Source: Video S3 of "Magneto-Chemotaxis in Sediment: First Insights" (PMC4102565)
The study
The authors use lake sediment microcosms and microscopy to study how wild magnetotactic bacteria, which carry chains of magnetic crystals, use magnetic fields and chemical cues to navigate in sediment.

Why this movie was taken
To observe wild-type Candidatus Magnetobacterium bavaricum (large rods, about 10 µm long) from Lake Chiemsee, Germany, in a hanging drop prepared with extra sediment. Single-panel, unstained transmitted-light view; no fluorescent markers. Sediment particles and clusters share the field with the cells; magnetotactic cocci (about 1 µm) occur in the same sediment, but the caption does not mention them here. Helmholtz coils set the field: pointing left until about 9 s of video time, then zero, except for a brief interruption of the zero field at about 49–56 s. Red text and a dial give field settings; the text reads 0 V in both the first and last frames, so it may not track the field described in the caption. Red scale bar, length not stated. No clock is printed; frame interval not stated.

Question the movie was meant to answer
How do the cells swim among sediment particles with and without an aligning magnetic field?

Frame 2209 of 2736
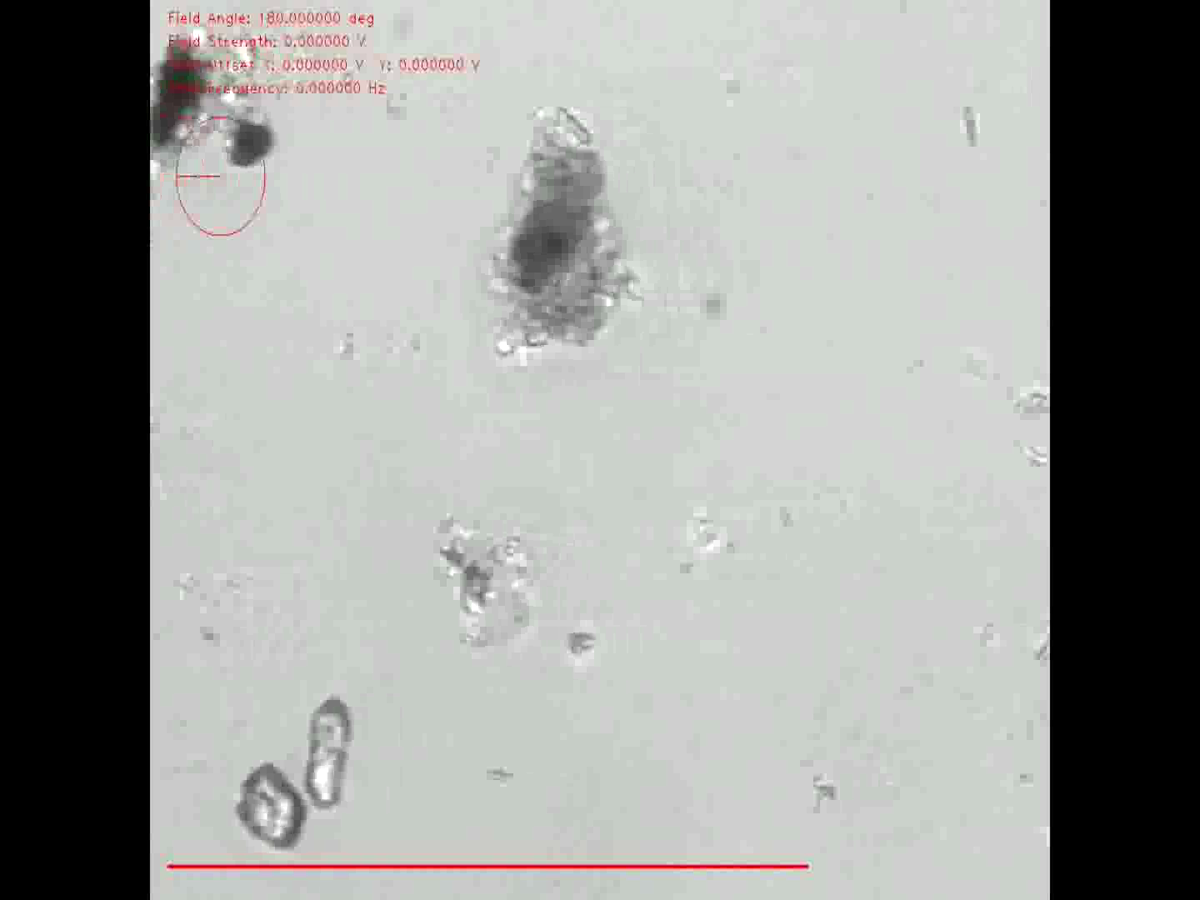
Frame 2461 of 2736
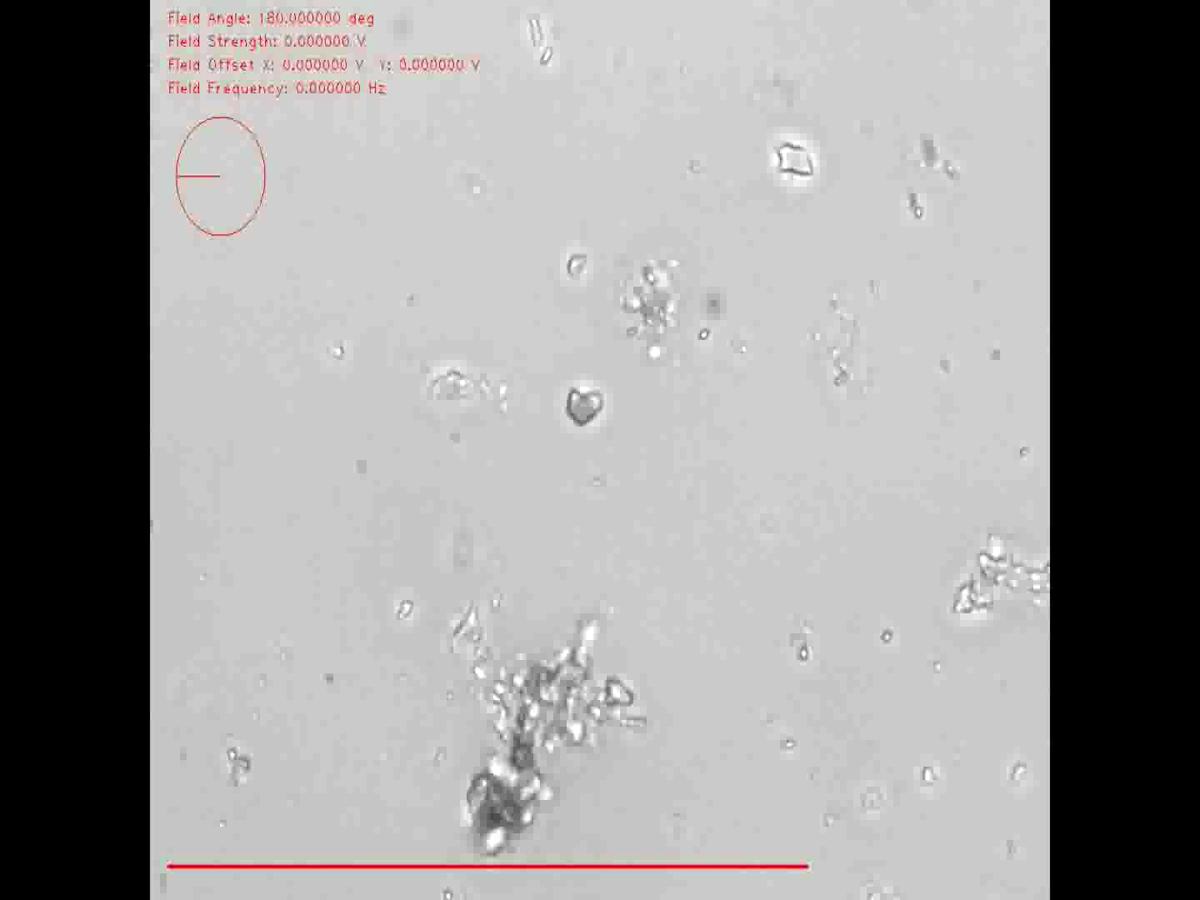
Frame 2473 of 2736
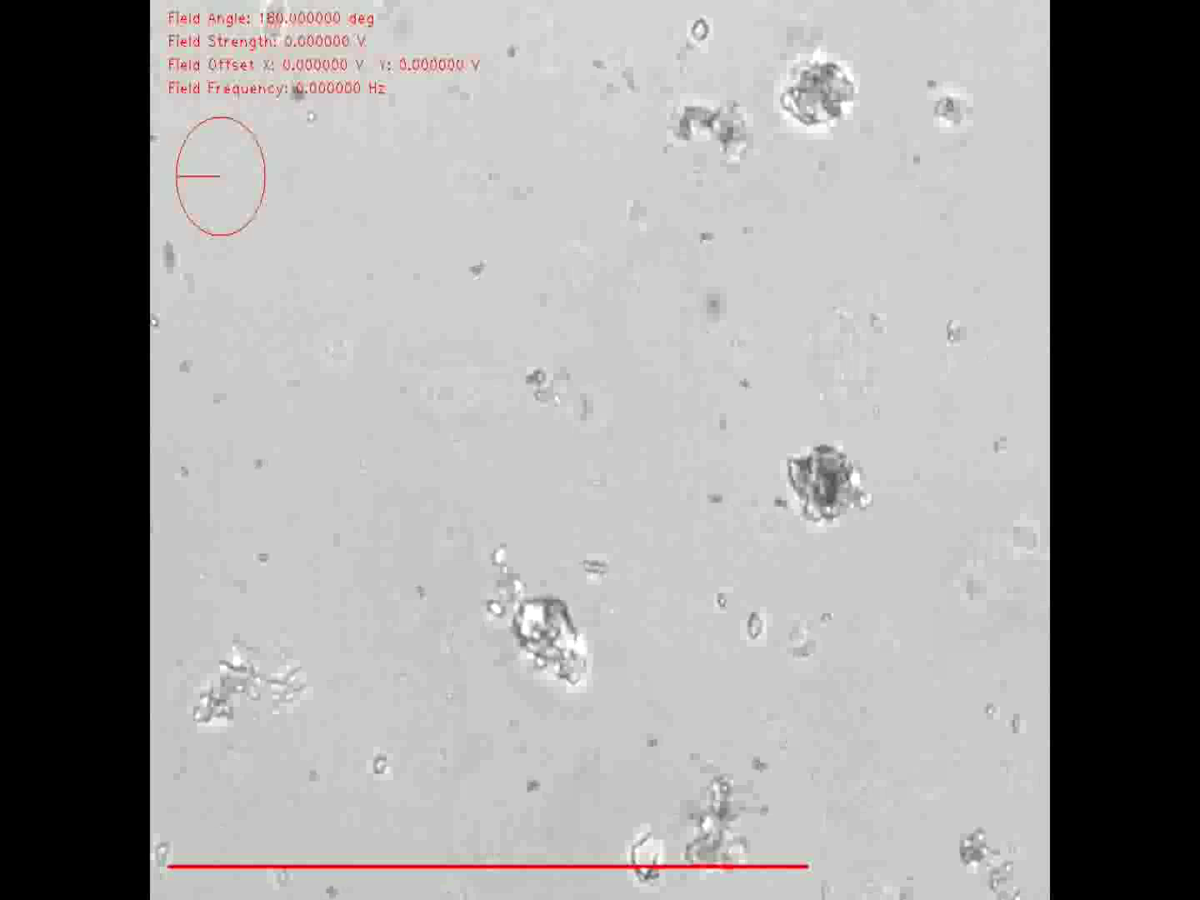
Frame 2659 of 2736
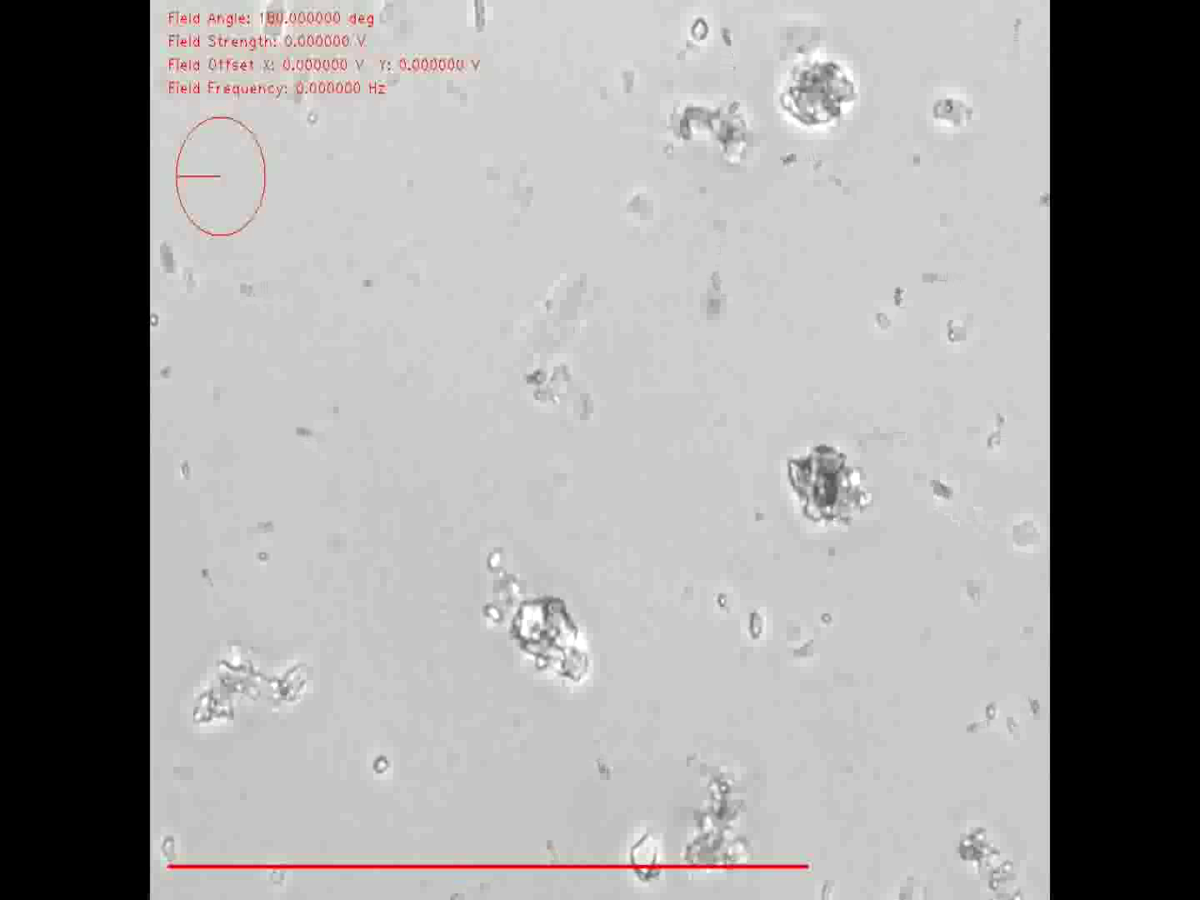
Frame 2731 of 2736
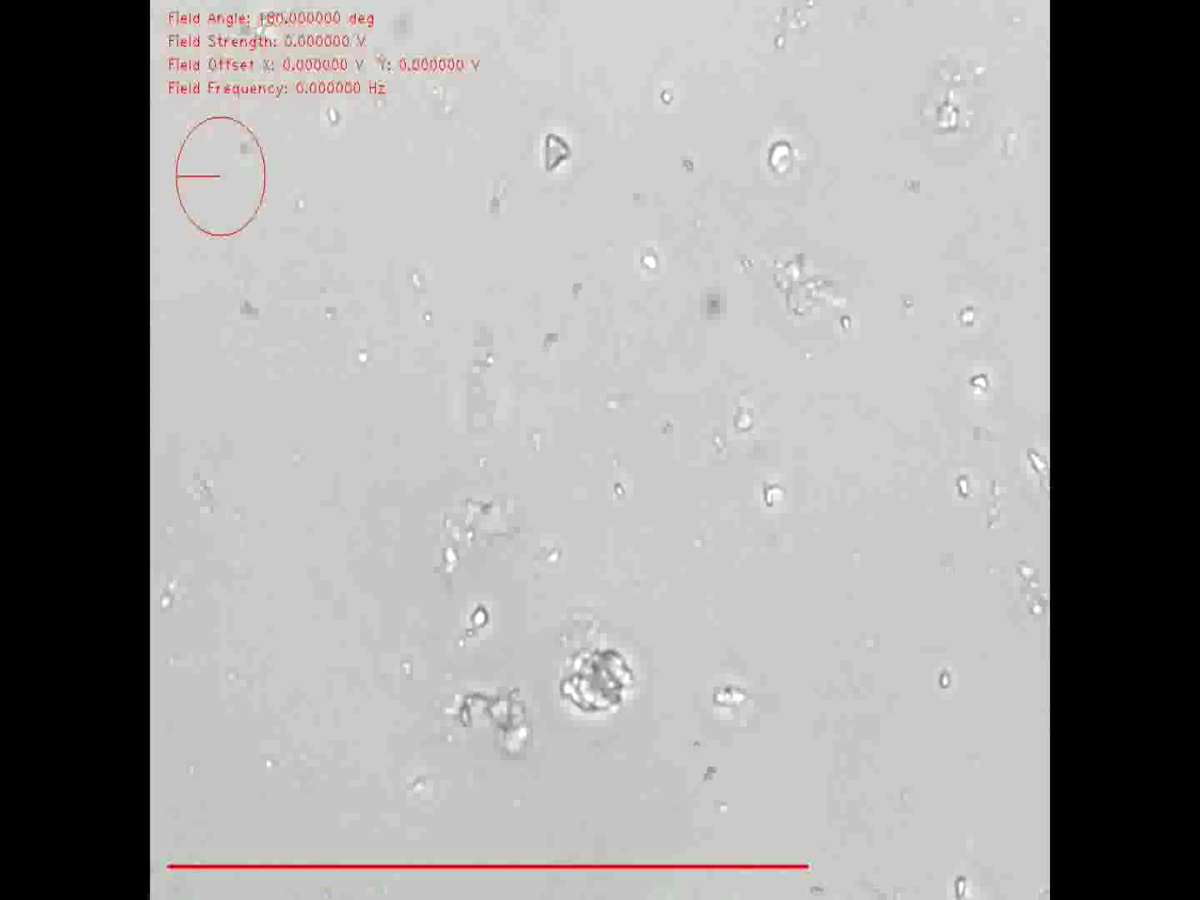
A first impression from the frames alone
A third episode of shared heading occurs when the caption lists zero field, and ends abruptly. In the frames, about two-thirds of followable tracks run in the old field direction, and a few run the opposite way along the same axis. Within about a second near frame 2590 this order fails, and only about a quarter keep that direction. Grains stay fixed and speeds differ, so flow is a poor explanation. The sudden, field-wide end resembles the two listed losses of guidance. Inference: the coils were probably on without being recorded in the caption or readout. A shared chemical or oxygen gradient could set a common direction but should not vanish so suddenly.

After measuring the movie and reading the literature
A probable unlisted field-on interval in Video S3
Near the end of the movie, where the caption lists zero magnetic field, 15 of 18 tracked swimmers head left together and over the next seconds curve apart, most likely because the coils were on and then off without the caption saying so; no coil record was available to prove it.

What could not be tested comes first: there is no coil log, and the on-screen readout shows 0 V even in two frames from listed field intervals. The coil state is therefore inferred from the cells. Nor did my tests show an abrupt, simultaneous end.

Magnetotactic bacteria turn like compass needles and swim along a field; without one their headings scatter. The caption of Video S3 lists field left until 9 s, zero field after, and one interruption at 49-56 s. The reader proposed a third aligned episode near the end.

The shared heading is real. In frames 2481-2536, 15 of 18 tracks head left and 1 right; in 2536-2586, 18 of 23 left and 3 right. In the preceding zero-field view, 7 of 20 head left and 6 right (P=0.0036, treating tracks as independent). The result survives changes in speed cut-off and aspect correction. Tracks in the listed field intervals lie on the same horizontal axis (7 of 9, and 11 of 11), although fewer go left (4 of 9, and 8 of 11), because cells reverse near sediment as the caption says.

The ending is slower and less complete than claimed. Leftward tracks go from 17 of 20 to 15 of 22 to 11 of 23 over 1-1.5 s, then stay near half. Before against after is only P=0.048, and quadrants differ. Individual departures scatter, and a sham switch time also yields 3 of 11. Tracks bend rather than snap, as after the second listed interval, but there the counts are small (5 and 6 tracks).

Camera and brightness are steady; three textured grains stay fixed, while four poor test boxes were unreliable. The start is hidden by a jump in view at 2466-2471.

I put an unlisted field-on interval at about 88%. A stray field, or a chemical gradient that happened to match the earlier axis, remains possible. At an inferred 25 frames per second the stretch is about 99-104 s. Repetition elsewhere is not testable: neither other movie has a stated zero-field interval, and my S2 score was inconsistent.

The source paper and PMC8870540 already describe aligned swimming in field and random swimming without it. What remains is a metadata caution for this one movie: do not use roughly frames 2471-2590 as zero-field data. The authors' highlighted events all precede 46 s and are unaffected.

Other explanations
Residual or stray field instead of coils (about 0.06): same pixels; leftover leftward bias afterwards (15/30) would fit it. Chemical or oxygen gradient (about 0.04): must match the earlier field axis within about 11 deg, have opposite swimmers on it (1/18, 3/23) and fade in a fixed view; oxygen was not measured. Flow or drift (about 0.01): camera static and 3 textured grains fixed, although 4 boxes were unreliable. Tracking artefact (<0.01): same tracker gives 7/20 in control, and result is robust to settings. Light change: brightness constant. A spliced clip is possible at the start, but the loss of order lies in one static view; this changes when the field was on, not whether.

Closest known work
Nearest: PMC4102565 (source, passages opened): same movie and behaviour. Next PMC8870540 (passages opened): same organism and hanging-drop coil instrument, states that cells swim at random once the field is removed. PMC9365388 (passages opened): Magnetospirillum tracked with field cancelled or applied in traps; other species, confined. PMC12440351, PMC12045620: search openings only. Left as new: only that frames about 2471-2590 of Video S3 are probably field-on despite the caption.

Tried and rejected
Synchrony of departures: not shown (3 of 14 never depart, sham 3 of 11). Clockwise turning after the end: 0.68 of 28 tracks, but 0.43 of 7 in a zero-field window, so no claim. Last segment 2691-2736: 1 of 7 left, axial -0.67, a vertical tendency on few tracks, unexplained. S2 motion score inconsistent. Overlay pixel comparison uninformative. Template match of the overlap failed (0.22, no better than other scenes); overlap is judged by eye only. Step-based scoring of the first listed interval gave leftward mean -0.03 and axial 0.63, diluted by reversing cells.

